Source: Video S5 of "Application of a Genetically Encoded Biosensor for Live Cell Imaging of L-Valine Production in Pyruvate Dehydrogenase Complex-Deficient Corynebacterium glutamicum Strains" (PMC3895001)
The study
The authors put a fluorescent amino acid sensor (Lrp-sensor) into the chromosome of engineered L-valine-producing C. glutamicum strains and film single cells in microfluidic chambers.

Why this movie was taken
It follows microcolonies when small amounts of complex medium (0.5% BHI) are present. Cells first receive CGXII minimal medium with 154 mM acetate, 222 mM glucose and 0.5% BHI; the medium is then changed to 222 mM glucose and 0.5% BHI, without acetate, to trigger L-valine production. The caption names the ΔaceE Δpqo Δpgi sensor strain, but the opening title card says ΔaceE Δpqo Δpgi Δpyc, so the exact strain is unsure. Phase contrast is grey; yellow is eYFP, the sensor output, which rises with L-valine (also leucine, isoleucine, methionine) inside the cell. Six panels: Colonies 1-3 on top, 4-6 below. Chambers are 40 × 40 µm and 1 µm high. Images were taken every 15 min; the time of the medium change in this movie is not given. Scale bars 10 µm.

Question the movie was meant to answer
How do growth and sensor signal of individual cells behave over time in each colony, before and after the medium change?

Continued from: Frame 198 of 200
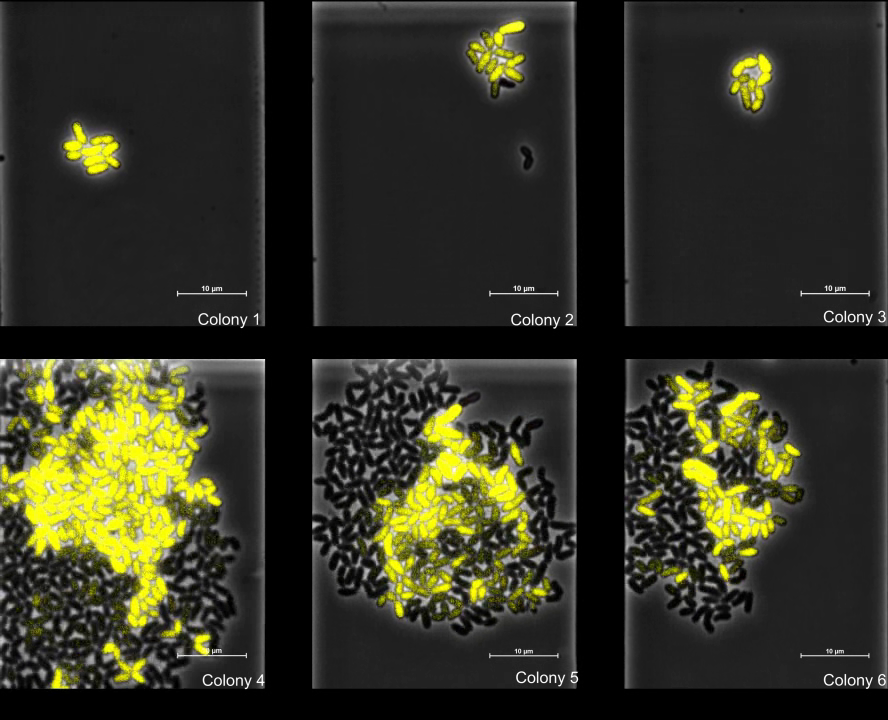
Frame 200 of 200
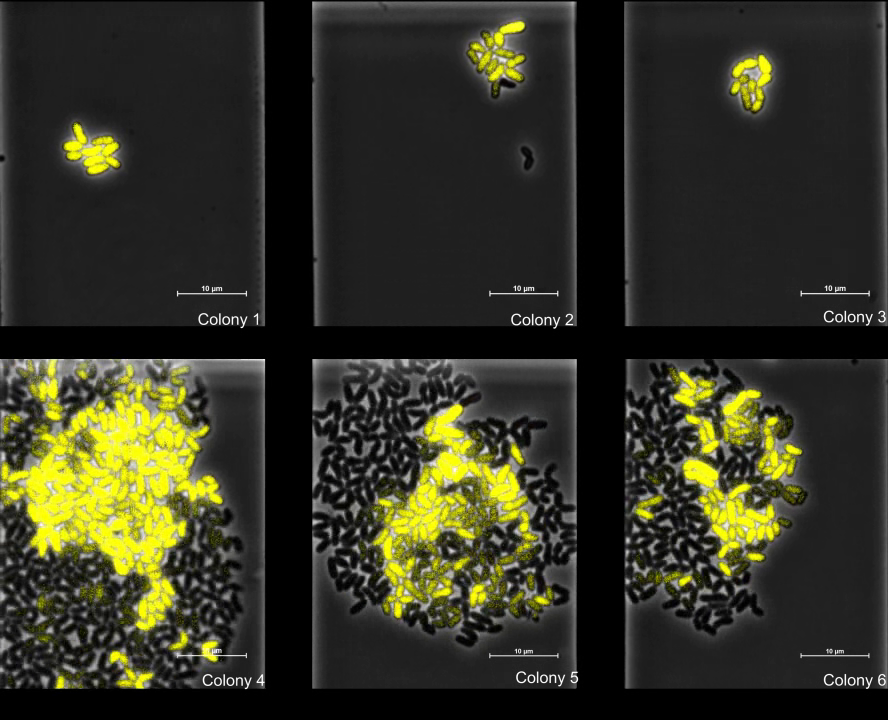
Sensor-dark cells keep turning nutrients into biomass while producers hold their eYFP and barely grow. In this short last step, colony 4's dark rods spread further along the lower chamber and push isolated bright rods outward, and colonies 5 and 6 gain a little at their dark margins. Colonies 1-3 and colony 2's inert pair do not visibly change. Faint rods in lower colony 4 and inside colony 5 hold or slightly raise their eYFP, so no return to the dark state is seen here.

Overall, the same acetate-free medium supports two persistent outcomes: slow growth with strong Lrp activation, or fast growth with little. Founders differed early and some lineages switched later, so inherited metabolic state probably combines with local conditions. BHI likely lets the non-producers grow: in a companion movie of the ΔaceE Δpqo Δpgi strain without BHI the colony lights almost throughout and no dark lineage expands, whereas with BHI a plain ΔaceE colony also produces dark growers. That companion's caption puts such cells in about half of colonies, which makes rare suppressor mutations a less likely explanation, though only sequencing could exclude them. The sensor cannot distinguish valine from other Lrp effectors.

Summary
These *C. glutamicum* cells cannot turn pyruvate into acetyl-CoA through pyruvate dehydrogenase, so acetate supports growth and its removal should divert pyruvate toward L-valine, reported by Lrp-driven eYFP. With acetate plus BHI (frames 27–51), most founders divided into groups of four to seven nearly dark cells and doubled or tripled in area; colony 4 lagged and colony 2's lower pair stayed inert. A faint eYFP trace rose in colonies 1, 2, 3 and 5 just before the card at frame 52, which marks the switch to acetate-free medium. Frame 65 repeats the last growth image. From about frame 76 to 90 eYFP rose strongly in colonies 1, 2 (upper group), 3, 5 and part of 6. Growth in colonies 1–3 then tailed off while they stayed bright, apart from one colony 2 rod that went dark. Colony 4, still dark, exceeded 40 cells by frame 116, then lit up patchily (from about 106 in a few cells, widely by 142–162). Dark rods outgrew producers in colonies 4 and 6 by frame 198, while colony 5 gained both. Strong Lrp activation thus mostly accompanied slow growth. Each image is held for two frames, so if none is skipped the movie covers about 3 h before and 17 h after the card.

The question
The movie answers it partly. Before the change, growth is unequal and the sensor almost silent, with a weak rise at the very end (frames 27–51). Afterward, colonies 1–3 brighten while growth slows to a near halt (76–200), colonies 5 and 6 split into producers and dark growers (90–200), and colony 4 grows dark, then induces in patches (116–162) while dark cells keep multiplying (180–200). The link between low growth and high eYFP is clear but not strict, because bright rods in colonies 2 and 5 divided and colony 4 induced while expanding. This movie alone does not settle the cause: it has no BHI-free arm, eYFP lags and saturates on display, and Lrp also senses other amino acids. Companion movies help: without BHI, the ΔaceE Δpqo Δpgi colony lights almost throughout and no dark lineage expands, while with BHI a plain ΔaceE colony also yields dark growers.

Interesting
1. Dark, fast-growing lineages persist beside bright producers (colony 5, frames 94–200). This could be an inherited metabolic state fed by BHI or suppressor mutations restoring acetyl-CoA supply. Heterogeneity is certain; the companion ΔaceE movie's report of such cells in about half of colonies, and their later induction here, favour a metabolic state. Sequencing recovered dark cells, and regrowing them through another acetate-to-glucose shift, would separate these.

2. Dark lineages switch on late, in clusters of neighbouring cells (colony 4, 116–162; colony 5, first beside its producers at 136–162, then inside at 162–198). Local BHI depletion, leaked valine or shared ancestry could contribute; I am moderately sure that position alone is insufficient, since colony 4 has bright edge cells and colony 5 has dark cells touching bright ones. Lineage tracking while varying flow, BHI or added valine would test this.

3. Single fluorescent rods go dark without visible growth (colony 5's outermost, over about 168–186; colony 2's lower-edge rod, 184–190). Dilution is unlikely, so leakage or acid quenching after damage is plausible, perhaps a cost of prolonged production. Several rods also go dark or pale in the companion BHI-free movie, so BHI is not required, but the mechanism is unproven. Propidium iodide and a pH-insensitive reporter would help.

